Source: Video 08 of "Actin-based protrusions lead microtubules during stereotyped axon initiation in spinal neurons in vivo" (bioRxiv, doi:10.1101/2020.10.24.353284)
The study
The authors film single, sparsely labelled neurons in the spinal cord of living zebrafish embryos, from 16 hours post fertilisation, to study how a new neuron starts its axon from the cell body and what the cytoskeleton does at that time.

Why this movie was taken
It compares F-actin and growing microtubules in one neuron before, during and after axon initiation. Embryos were injected with mRNA at the 32-64 cell stage, so labelling is mosaic. No drug or mutation is mentioned for this movie. Lifeact-Ruby (grey) reports F-actin; EB3-GFP (green) binds the plus-ends of growing microtubules. Images are transverse reconstructions from a confocal time lapse. Left panel: merge; right panel: EB3-GFP alone. Arrows mark the axon tip; arrowheads mark a place in the EB3 signal the authors point to. The printed clock runs from -30 to 60 min over 10 frames (about 10 min apart, inferred); 0 is axon initiation, the first time point with a persistent protrusion that later became the axon. Scale bar 10 µm.

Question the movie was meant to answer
Where are F-actin and growing microtubule plus-ends in the neuron before, during and after axon initiation?

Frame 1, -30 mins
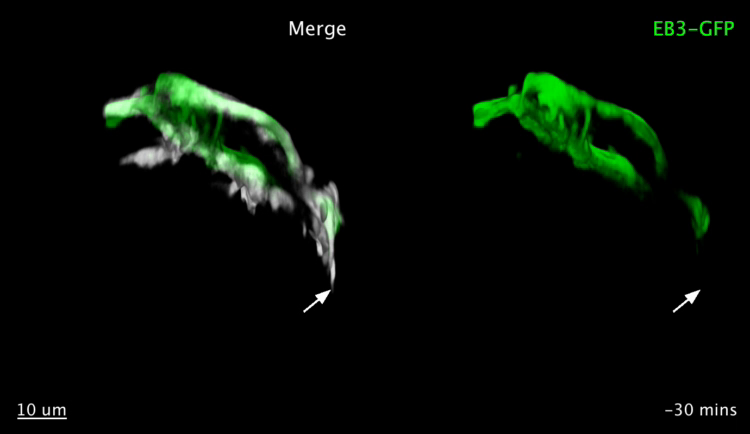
A newborn spinal neuron has to turn one site on its surface into an axon. Actin filaments polymerise beneath the membrane and push out filopodia and lamellipodia. Microtubules form the stiffer core and transport track that in other neurons helps stabilise a protrusion. Lifeact-Ruby reports the F-actin and EB3-GFP the growing microtubule ends. The EB3 signal here is broad and continuous rather than separate comets, so it shows where microtubules are concentrated, not individual growth events. The movie asks which of these systems occupies the axon site, and when.

Thirty minutes before initiation, the neuron is already elongated and exploring. EB3 fills the stout process at one end, probably the attachment toward the midline, and runs along both sides of the cell body around a dark space that is probably the nucleus, with thin strands crossing between them. F-actin-rich, EB3-poor protrusions project from the lower surface of the soma. At the opposite end, the arrowed process tapers to an F-actin tip; an EB3 patch lies in its base but stops several micrometres short of the end. Actin therefore leads here, with microtubules behind. By the authors' definition this protrusion is not yet the persistent axon, so it is probably exploratory and may retract.

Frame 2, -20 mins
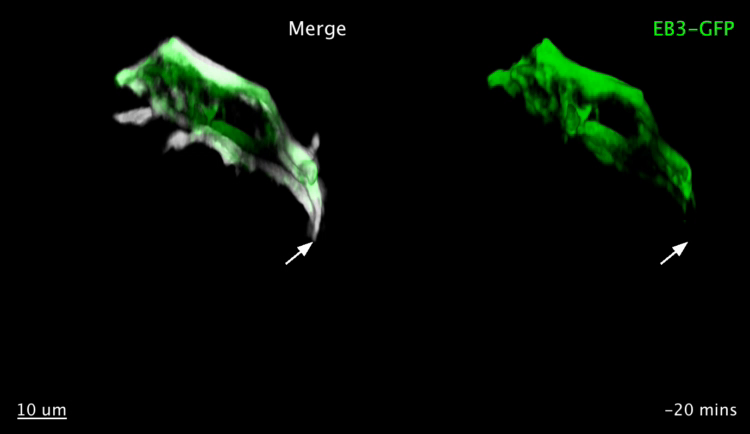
The neuron is probably consolidating its exploratory end rather than lengthening it. Measured from the soma, the arrowed tip has pulled back by roughly 5 µm, so this protrusion is still not holding its ground, in line with its pre-initiation label. The small F-actin spikes that fringed it have mostly gone, leaving a smoother, tapering process, and a continuous F-actin band now runs into it along the lower side of the soma where separate protrusions stood before. Other F-actin-rich protrusions persist near the opposite end, so exploration has not yet narrowed to one site.

The EB3 patch in the base, formerly separated from the soma by a gap, now joins it. Microtubules growing in from the soma could explain this, but so could cytoplasm filling a thicker base. The EB3-poor tip has shortened from about 10 to 6 µm, mainly because the actin tip withdrew; EB3 has not clearly advanced. F-actin still leads.

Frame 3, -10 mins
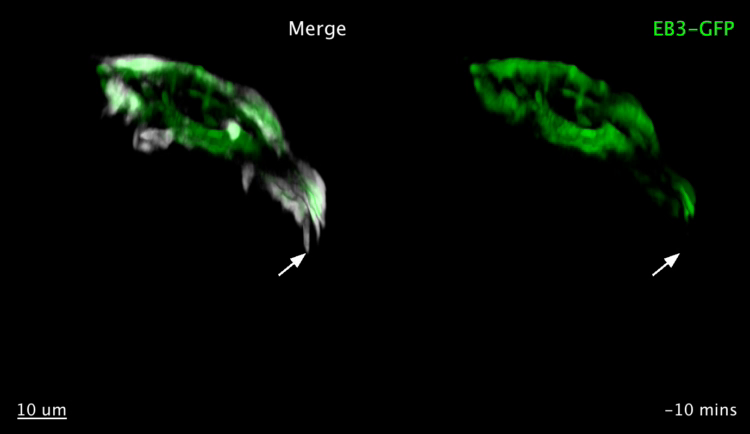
The neuron has switched its exploratory end from a smooth taper back to active probing. F-actin now spreads into a broad, fringed fan there, with several finger-like protrusions. The longest, at the arrow, is a filopodium-like spike about 6 µm long without detectable EB3. This pattern would fit renewed actin polymerisation at the membrane, perhaps several protrusions competing before one persists. The F-actin band along the lower soma has broken up, leaving a short separate spike and the protrusions near the opposite end, so activity is more concentrated at the future axon end but not confined to it.

EB3 has thinned in the neck between soma and fan, so the earlier join was not a lasting microtubule supply line, although a thinner neck could also dim the signal. Within the fan, EB3 forms narrow streaks along the outer side, probably microtubule bundles pointing outward, ending about 7 µm short of the arrowed tip. F-actin still leads, with some microtubules already in the base.

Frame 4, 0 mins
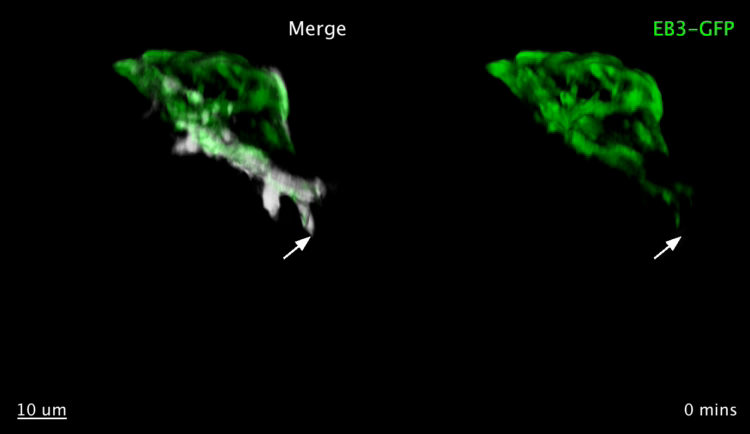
The neuron has now made the protrusion the authors score, in hindsight, as its axon, and it has done so with F-actin filling the site but very little EB3. The broad fan has resolved into an F-actin-rich stalk with discrete branches. The arrowed one contains a thin EB3 streak ending about 2 µm from its tip, whereas a thicker neighbour of similar length has F-actin but no detectable EB3. A few microtubules have probably entered one branch, which could help it persist. Yet the whole stalk holds only 2-3% of the neuron's visible EB3, against 5-6% in the fan ten minutes earlier, so initiation does not coincide with an influx of growing plus-ends. The tip has not advanced either, so initiation here is not a burst of lengthening. Ten-minute gaps leave open whether the branch is the earlier spike or a new one.

F-actin has also shifted: it has largely left the medial end and now forms a continuous band along the lower soma into the stalk. Within the soma, EB3 strands seem to converge near the lower side, possibly an organising centre, though projection could create this. In a sister movie with a centrosome marker, the centrosome lies well away from the axon base at initiation, so such a centre need not mark the axon site.

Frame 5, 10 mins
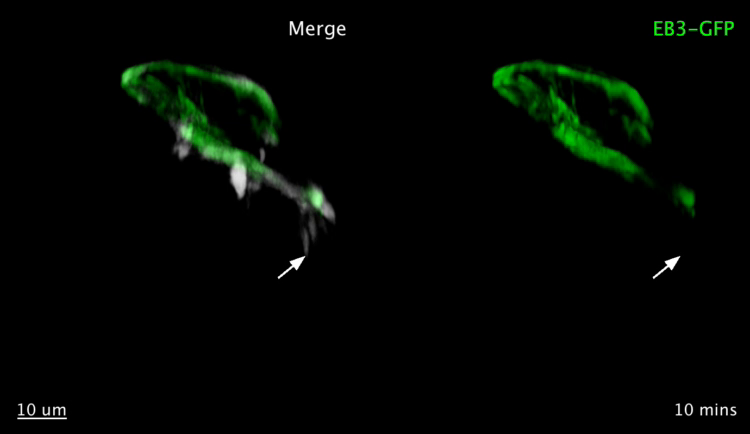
The young axon is becoming a thin shaft ending in a growth-cone-like tip, with a small, compact EB3 patch in it. At initiation EB3 there was only broken streaks, so the few distal plus-ends have drawn together. They have not become abundant: the patch holds about 4% of the visible EB3, no more than this end held before initiation. The axon is therefore still mainly an F-actin structure. F-actin runs without a break from the soma to the patch, whereas EB3 fades out for roughly 4-5 µm between them. This gap is probably a thin shaft with few microtubules, although microtubules polymerising mainly at the tip would look similar.

Several slender F-actin filopodia fan out beyond the patch. The arrowed one lies only a few micrometres further out than the last scored tip and has no detectable EB3, leaving EB3 about 9 µm behind. The earlier streak in one branch therefore did not mark lasting microtubule capture.

A thick, EB3-poor actin protrusion now sits much nearer the soma, either left behind as the shaft lengthened or newly formed. Fine EB3 strands still fan from the lower soma across the probable nuclear space, modestly supporting an organising centre there.

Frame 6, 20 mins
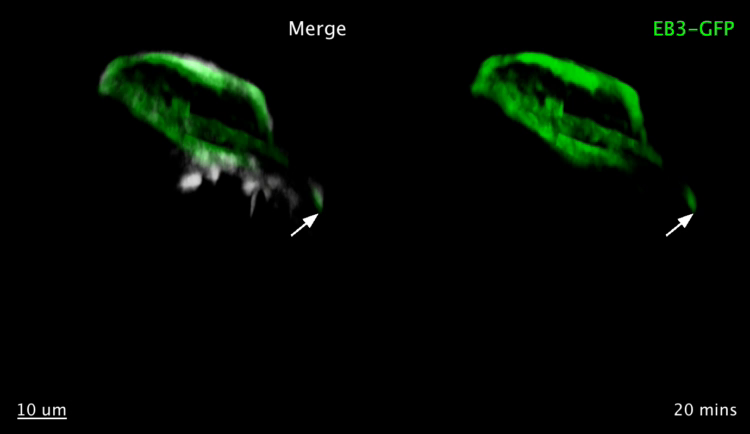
The axon has stopped probing at its tip, and its distal end has shrunk in both markers. The slender filopodia beyond the patch are gone, the scored tip has drawn back by about 7 µm, and F-actin there is reduced to a faint rim. The EB3 patch stays in roughly the same place and reaches almost to the arrowed tip, but it has lost about half its area and signal and now holds only about 1% of the visible EB3. EB3 thus fills the former 9 µm gap because the actin filopodia withdrew, not because microtubules advanced. A remnant of microtubules may help hold the young axon in place, but losing EB3 alongside F-actin weakens the idea that a stable core is already there. Part of the tip may instead have left the reconstruction.

F-actin is now richest along the lower soma and axon base, in blunt protrusions and a filopodium about 5 µm long, so becoming an axon has not silenced actin activity elsewhere. Between soma and tip F-actin is faint and broken and EB3 is undetectable over about 5 µm, probably a very thin shaft or one partly outside the reconstruction. EB3 in the soma now forms broad, straight-edged sheets, probably partly reconstruction artefact, so this frame cannot test the proposed organising centre.

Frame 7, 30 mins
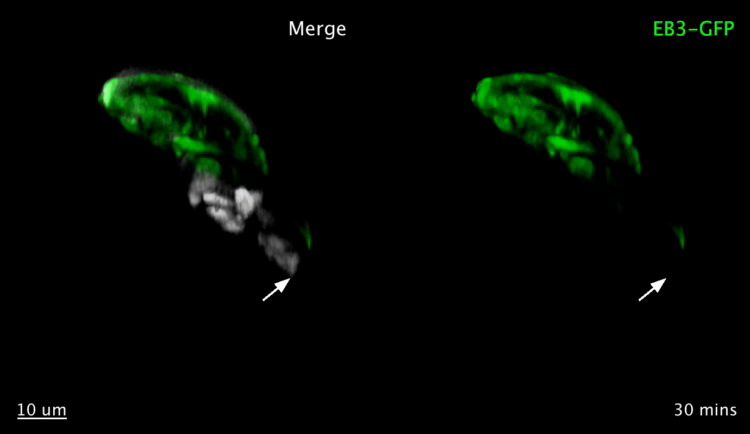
The axon has resumed growth, and F-actin leads again. After allowing for a few micrometres of cell drift, the arrowed tip is roughly 10 µm further out, the largest advance so far, and it ends in a broad, blunt F-actin lobe rather than slender filopodia. That pause at 20 minutes was therefore temporary. Renewed actin polymerisation at the membrane could drive this advance, though the movie cannot show force.

The distal EB3 patch has also moved outward, by less, and has shrunk to a sliver about 7 µm behind the tip. It lies along the outer flank of the F-actin lobe rather than in its centre. The new front may thus have grown from the faint actin beside the patch, or turned past it; microtubules do not visibly fill it.

F-actin is strongest in thick lobes at the axon base, with almost no EB3. In the soma, EB3 breaks from sheets into patches and a short band near that base, possibly microtubules oriented toward the axon, but still without a visible link to the distal sliver.

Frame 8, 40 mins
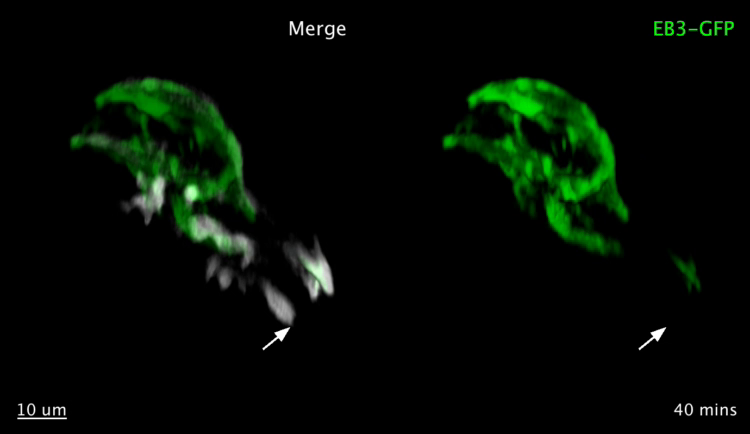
The axon's distal end is spreading into at least two actin-rich parts, still with few growing microtubule ends, while EB3 now appears in its base. The arrowed F-actin lobe has moved out roughly 8 to 10 µm with no detectable EB3, so this advance too is led by actin. Beside it, the distal EB3 sliver has grown into a forked patch now enclosed by a pointed F-actin fan, so that flank probably belongs to a second branch or another part of a widening growth cone. This patch still holds only about 2% of the visible EB3.

The thick F-actin base was nearly EB3-free at 30 minutes; now an EB3 band about 15 µm long leaves the lower soma and runs through it. Microtubules growing in from the soma would explain this. However, the visible EB3 area of the soma has also nearly doubled, so cytoplasm moving into the base, or a fuller view of the cell, could contribute. A gap of 8 to 9 µm separates this band from the distal EB3.

New F-actin spikes on the lower soma show that protrusion remains unconfined. A compact spot rich in both markers lies near the base, but Lifeact and EB3 cannot identify it as an organising centre.

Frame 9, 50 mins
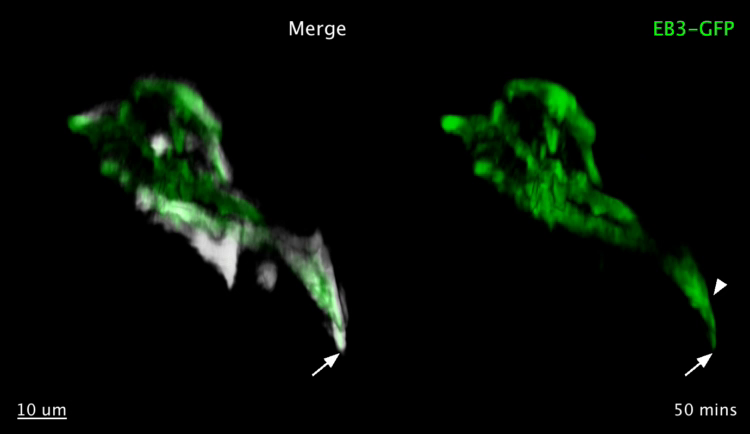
EB3 becomes enriched in the axon for the first time, as the axon advances along the flank that already held some. The distal share of visible EB3 jumps from about 2% to 11-12%, and its average brightness now matches the soma, so many more growing microtubule ends have probably entered. The forked patch inside an actin fan is now a tapering process whose tip lies roughly 11 to 12 µm further out, with EB3 over about 20 µm (arrowhead) and thinning almost to the arrowed tip. For the first time during an advance, EB3 keeps close to the F-actin front. This comes well after initiation, with growth rather than with the first protrusion.

The EB3-free lobe arrowed earlier is gone, leaving at most a small isolated actin remnant. The arrow has therefore probably switched branches, and microtubule entry may have favoured the surviving one, though ten-minute gaps cannot show cause.

The EB3 gap to the base has narrowed to about 4 µm, bridged by faint F-actin, which supports a thin continuous shaft. A large, EB3-poor actin protrusion at the lower soma and axon base shows that richness in F-actin does not by itself mark the axon. The actin-rich spot in the soma now lacks a matching EB3 peak, so if it is the same spot, it is unlikely to be the organising centre.

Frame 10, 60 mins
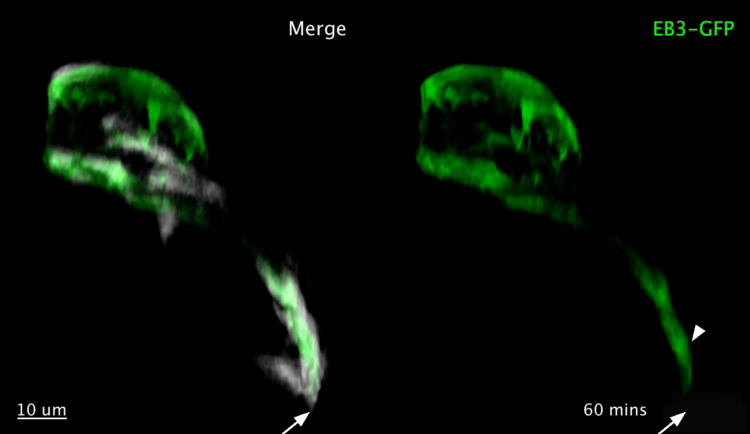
The axon is now elongating with EB3 along most of its length, so growing microtubules have probably kept pace with the actin front for a second interval. After allowing for soma drift, the tip is roughly 15 µm further out, the fastest advance yet. Distal EB3 has lengthened from about 20 to 30 µm, ending 3-4 µm short of the arrowed F-actin tip, and now holds about 15% of the visible EB3, its highest share. A faint EB3 thread reaches back toward the soma where F-actin is undetectable, strengthening the thin-shaft reading, though a short gap remains.

Near the tip, an F-actin-rich side process about 12 µm long lacks EB3, so the growing end still probes with actin. The large basal protrusion has shrunk to a spike, but F-actin persists around the soma and axon base.

Across the movie, actin led the early protrusions and initiation itself. EB3 stayed a small part of the nascent axon for 40 minutes, then filled the branch that grew. That fits microtubules supporting growth more than starting the axon. In a sister movie, a neuron in nocodazole, which depolymerises microtubules, still makes an actin-rich, axon-like protrusion. Whether microtubules select the surviving branch remains unproven.

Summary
A new neuron builds its axon with two filament systems. Actin polymerising under the membrane pushes out exploratory protrusions, and microtubules form the core that, in other neurons, stabilises some of them (PMC10913830). From -30 to -10 min this neuron probed from several sites. Its future axon end changed from a taper to a fringed F-actin fan, with EB3 in its base but not at the tip. At 0 min one branch, with a thin EB3 streak, was scored as the axon, without a burst of lengthening and without EB3 enrichment. From 0 to 40 min the nascent axon held only about 1-4% of the visible EB3, in streaks and then a small distal patch that shrank at 20 min as the filopodia withdrew. Growth resumed at 30 to 40 min behind an EB3-free actin lobe. By 50 min that lobe was largely gone, the axon advanced along the neighbouring flank that held EB3, and its EB3 share jumped to 11-12%. By 60 min it was extending fastest, with about 15%. This fits actin starting the axon and microtubules joining as it grows, a causal order this movie alone cannot prove.

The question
Largely answered for this cell. Before initiation, F-actin occupies the tip and fringe of the future axon end and other soma protrusions. Most EB3 is in the soma, with 5-11% in the base of that end, 7 to 10 µm short of the tip at -30 and -10 min. At initiation (0 min), F-actin fills the stalk and its branches, while EB3 stays mostly in the soma and only a sparse streak enters one branch. Afterwards, EB3 remains a minor distal patch (10 to 40 min), then becomes a long core just behind the F-actin tip during growth (50 and 60 min). F-actin also remains at the soma and axon base. Broad EB3 signal, ten-minute intervals and one cell leave individual plus-ends, their growth direction and the generality of the sequence unresolved.

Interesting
1. The EB3-free actin lobe leading at 40 min was lost, and the EB3-containing flank became the axon. Microtubule entry may decide which branch survives, even if it is not needed to start one: a sister movie shows an actin-rich, axon-like protrusion forming and persisting in nocodazole. Moderately sure of the switch, unsure of the cause. Test: image every few seconds to a minute, and locally block microtubule growth in one branch with a photoswitchable inhibitor.

2. A distal EB3 patch appears separated from the soma for much of the movie, by about 5 µm at 10 and 20 min and 8 to 9 µm at 40 min. Microtubules may polymerise locally in the tip, or the shaft may hold too few to detect. I favour a thin shaft, given the continuous F-actin at 10 min and the faint EB3 thread at 60 min. Test: add a membrane marker and a microtubule-lattice label, and track comets at high resolution.

3. The stout EB3-filled process at the presumed medial end at -30 min is absent at -10 min, but a pointed EB3-rich medial end is back at 0 min and a stub at 40 and 50 min. It may have left the reconstruction or be retracting and re-extending. Zebrafish spinal neurons usually detach apically before axon growth (PMC6584357), yet the neuron in the centrosome movie keeps a long medial process while its axon grows. Losing the attachment is therefore unlikely to be what frees cytoskeletal material for the axon. Low confidence. Test: label apical junctions, time detachment against initiation in many cells, and sever or stabilise the process.

